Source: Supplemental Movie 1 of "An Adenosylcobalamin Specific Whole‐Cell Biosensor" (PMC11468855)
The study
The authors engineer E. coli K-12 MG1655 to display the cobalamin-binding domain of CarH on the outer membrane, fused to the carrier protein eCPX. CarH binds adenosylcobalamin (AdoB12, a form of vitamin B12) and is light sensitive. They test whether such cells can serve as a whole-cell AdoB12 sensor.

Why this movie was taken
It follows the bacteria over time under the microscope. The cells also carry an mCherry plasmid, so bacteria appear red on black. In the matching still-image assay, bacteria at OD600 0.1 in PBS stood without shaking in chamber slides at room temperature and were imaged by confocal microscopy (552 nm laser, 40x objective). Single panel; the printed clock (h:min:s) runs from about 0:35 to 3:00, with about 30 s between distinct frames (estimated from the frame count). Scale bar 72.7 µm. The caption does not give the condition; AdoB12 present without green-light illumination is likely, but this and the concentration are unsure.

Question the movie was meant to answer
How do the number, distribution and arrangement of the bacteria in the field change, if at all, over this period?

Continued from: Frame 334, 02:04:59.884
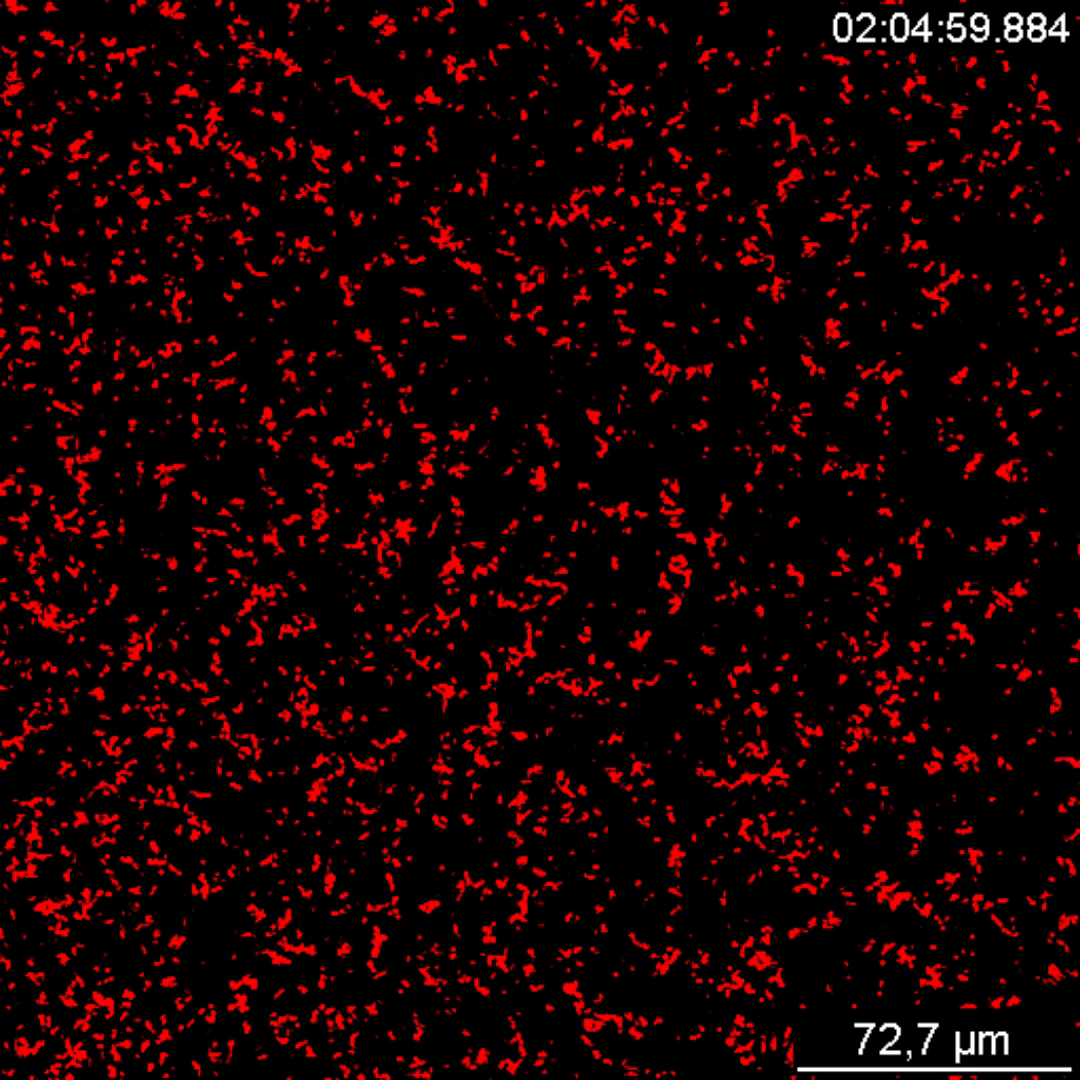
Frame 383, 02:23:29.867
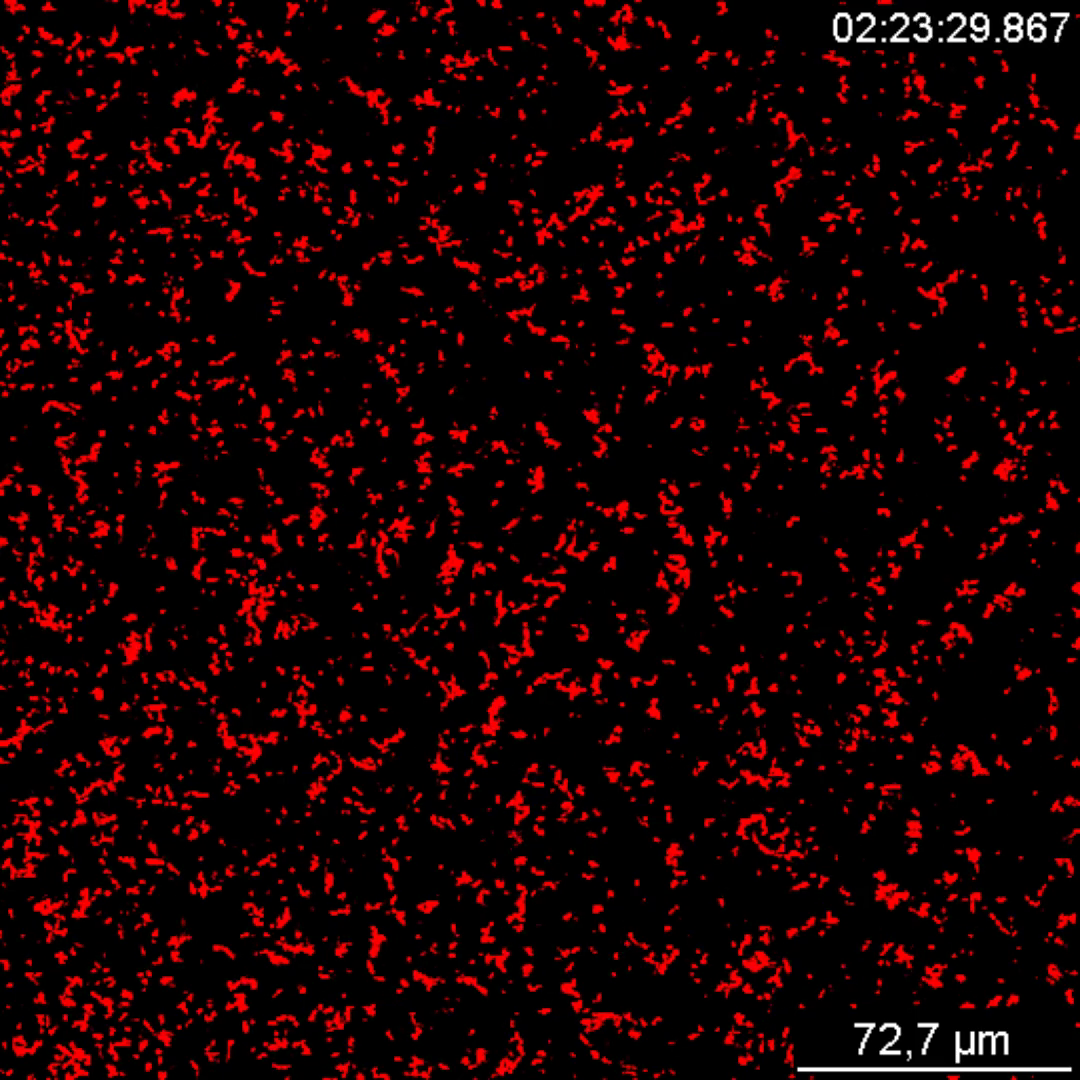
The bacterial layer has nearly reached a standstill in number, and what continues is exchange and slow enlargement of groups. Over these 18 minutes most chains and clusters keep both position and outline, including the comb-shaped row and the curved group near the centre, so these cells are probably held by the glass, by each other, or by both. Wide bare patches also persist, so cells are not roaming far. Clusters larger than about ten cells rise from roughly 12 to 19% of the cell area.

Some of this growth arrives ready-made. Near the centre, a long branched group appears in a nearly empty gap between about 130.5 and 131.5 minutes, too fast and too complete for neighbours to have gathered; it probably sank in already joined, and it is still recognisable, though more broken, at 143. In the fuller half, by contrast, a denser branched cluster builds up over about ten minutes as faint cells within it brighten in place and fill its gaps. Both routes leave open, irregular groups, as expected if contacts lock before cells can repack. Cells that join while free in suspension must hold each other without help from the glass, but CarH bridging and nonspecific adhesion still look alike.

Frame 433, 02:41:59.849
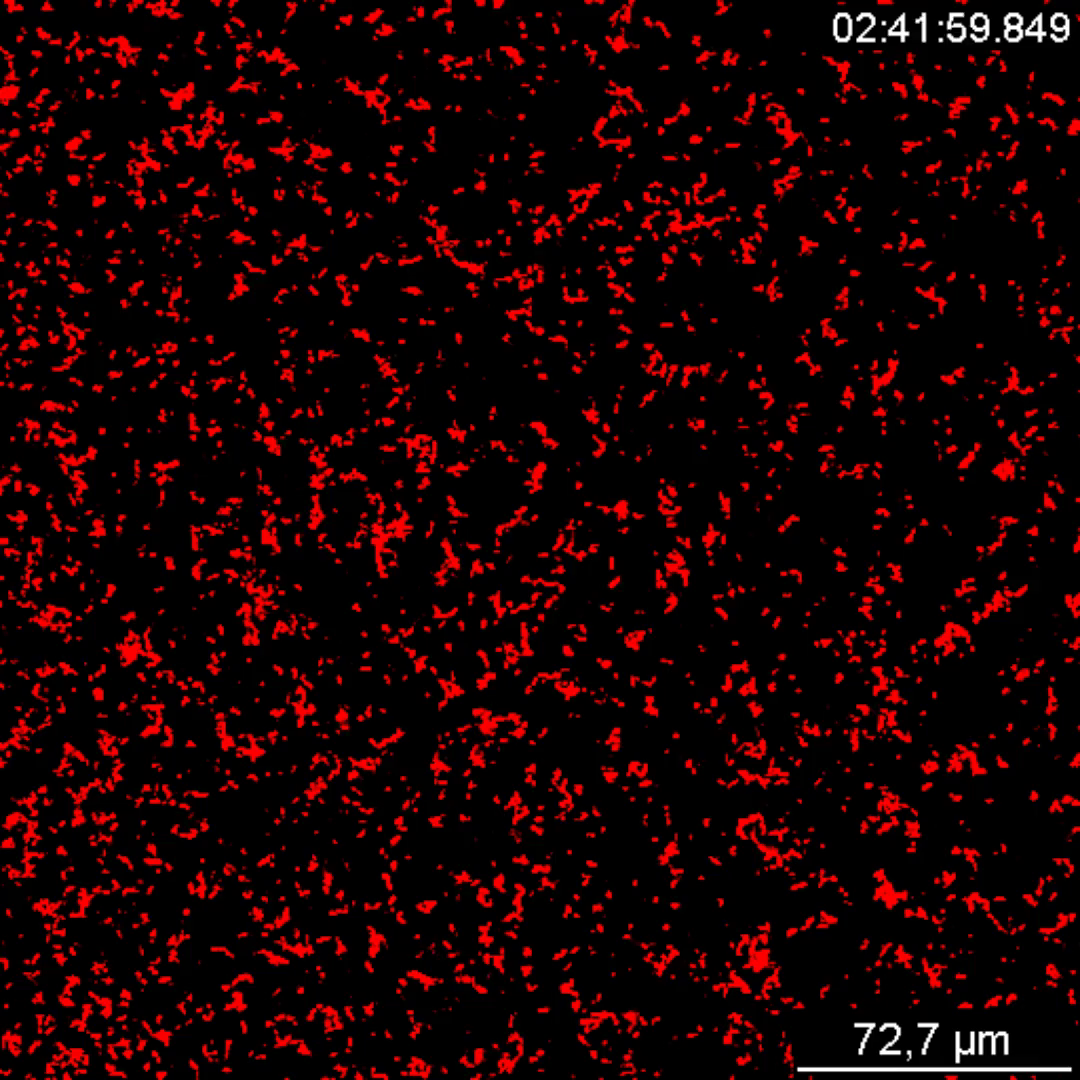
The bacteria continue to coarsen into larger groups while individual cells come and go at nearly equal rates. Most landmarks hold, including the comb-shaped row, and clusters larger than about ten cells rise from roughly 19 to 23% of the cell area. Near the centre, a curved group and the small cluster beside it stay apart until about 155 minutes, when a short chain of cells appears across the gap within 30 seconds and links them. Over the next two minutes an arm of the joined group swings to a new position while its base stays put, so its cells are held to one another more than to the glass. The thick, branched aggregate then persists to 162 minutes, which fits bridging by a newly landed chain and lasting contact.

Elsewhere, a broken column of cells becomes more continuous and a new arch forms near it in the last minutes. Losses continue too: a clump near the comb-shaped row carries an extra chain from about 151 to 154 minutes and then loses it, a dense branched cluster thins, and another shrinks to a narrower strand, so some cells detach, shift or leave focus. The groups remain open networks, as expected if cells stick on contact and cannot easily repack. CarH bridging could supply that stickiness, but the movie cannot identify the bond.

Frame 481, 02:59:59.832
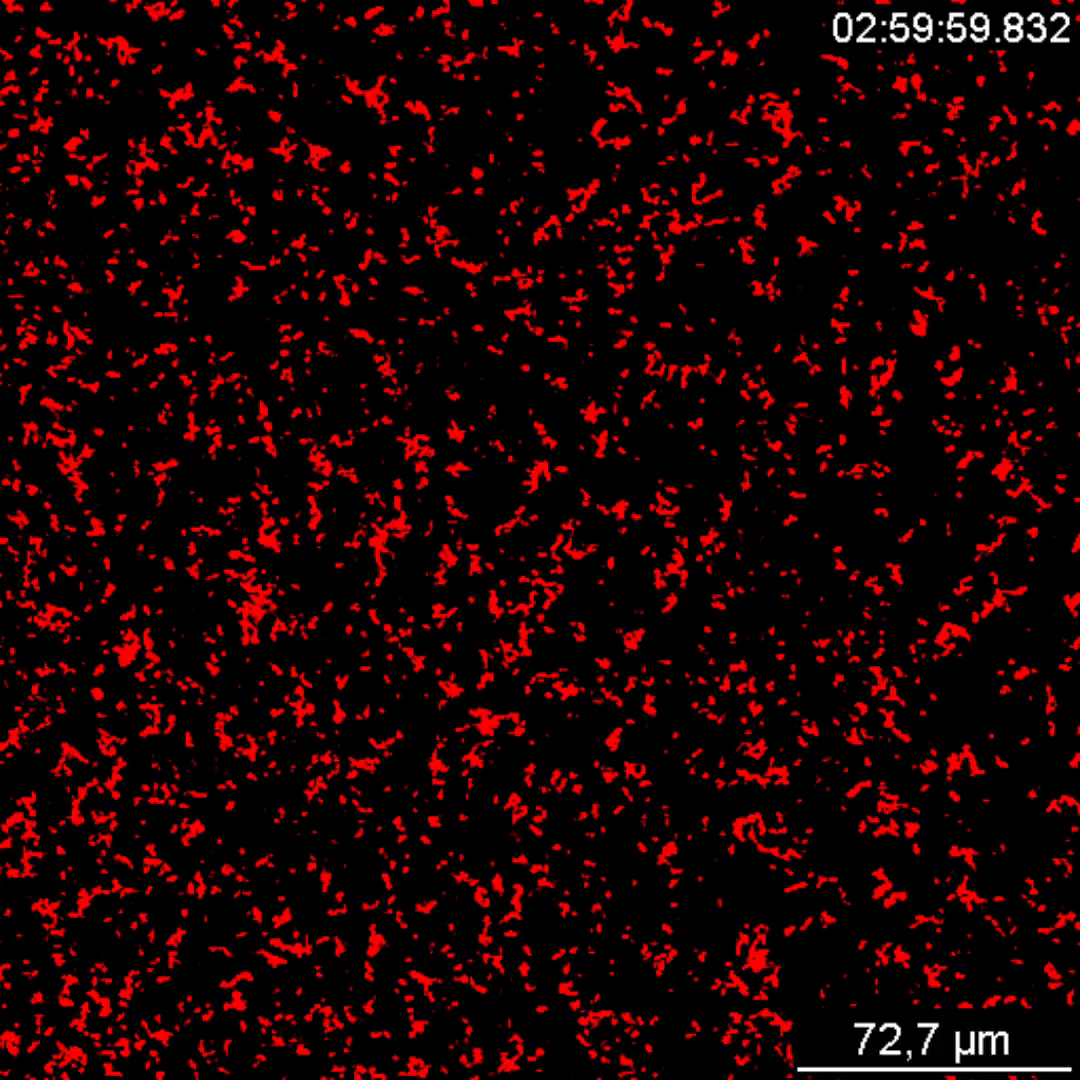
The bacterial layer has reached a rough balance: cells appear and vanish at nearly equal rates, faster than before, with little net gain in number or clustering. Most landmarks persist, including the comb-shaped row and the ring of cells nearby, so many contacts with glass or neighbours last for tens of minutes. A dense group in the fuller half thickens as cells are added to it. In the emptier half a compact clump grows in steps over the last six or seven minutes: a small curved group gains a second piece at about 176 minutes and then several more cells in the final two. Separate additions to a resident group fit this better than one aggregate sinking in.

Other groups loosen: the arch noted at 162 minutes is gone, the broken column separates again, and one solid clump opens into a branched shape. Small groups also visit for a minute or so and leave, so not every contact holds.

Over the whole movie, scattered cells become a crowded layer of open groups, through settling of single cells and ready-made aggregates, piecemeal additions on the glass, and a shift in focus. About half the cells end in touching groups, three times the share expected from random placement, so the cells do stick. CarH bridging could do this, but showing it would need B12-free and green-light controls.

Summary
These *E. coli* display CarH's B12-binding domain on their outer membrane, while cytoplasmic mCherry shows only where cells are. In other work, CarH with AdoB12 forms tetramers in the dark, and cells of this kind clump through them [PMC11673460]. At 35 minutes the bacteria are mostly isolated rods and pairs, with a few compact clumps that landed whole. From then until about 72 minutes the visible number climbs smoothly, and afterwards mainly the groups grow. Settling contributes, but most cells that become visible before 72 minutes brighten slowly in place, so a slow change of focal depth probably adds many. Between 1:45:59 and 1:46:29 the count jumps by about half. Many cells that had faded earlier return to their old spots, so this is best explained by a focus shift. Afterwards numbers hold nearly steady while groups enlarge until about 2:42. Most cells stay fixed; groups grow as single cells and ready-made chains land on or beside them. By 3:00 gains and losses balance. The adhesive molecule is not visible.

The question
The movie answers the descriptive question clearly for arrangement, but only partly for number. Visible bacteria increase many-fold between the 0:35 and 1:46:29 frames and then change little, although focal drift and the focus shift make the true count uncertain. Their distribution remains uneven: the side fuller at 35 minutes stays fuller, and bare patches persist. Grouping at 0:53 is no more than random placement would give. By 1:12 it is more than twice the random expectation, and by 3:00 about half the cells touch others, against about 15% at random. Crowding therefore cannot explain the grouping, and cells really do adhere. Clusters over 25 µm² reach about a quarter of the cell area by 3:00, though 13 to 44% depending on the brightness cut-off. A later assay with the same strain and size limit found about 50% with AdoB12 and under 20% without [PMC11673460]. Whether AdoB12-bound CarH causes the adhesion here is not answered, because no B12-free or green-light control is shown.

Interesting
1. Multi-cell groups often appear within 30 to 60 seconds, already branched, such as the one near the centre at 2:11. They probably joined in suspension and sank, which is adhesion without help from the glass. I am fairly sure of the abrupt arrivals and unsure of the bond; antigen 43 or curli could also stick cells together. Image the fluid above the glass across AdoB12 doses, with a binding-dead CarH mutant and an adhesin-deletion strain.

2. Some groups loosen or leave while others persist, such as the hook-shaped chain lost between 1:36 and 1:40 and the arch gone by 3:00. Bonds may be weak, or the imaging laser, if 552 nm was also used here, may photolyse AdoB12 and release cells; in other work a 552 nm laser took CarH films apart within 10 s [PMC11673460]. The loosening is clear; the laser idea is a guess. Compare repeatedly scanned fields with unscanned neighbours, or image a far-red reporter.

3. Between 35 and 72 minutes, most newly visible cells brighten over about ten minutes without moving, while earlier ones fade. Focal drift, or tethered rods slowly lying down, could explain this; settling alone cannot. I am fairly confident of the drift, because many faded cells return at 1:46:29. Repeated z-stacks with autofocus and tracer beads, plus a non-motile strain, would separate them.

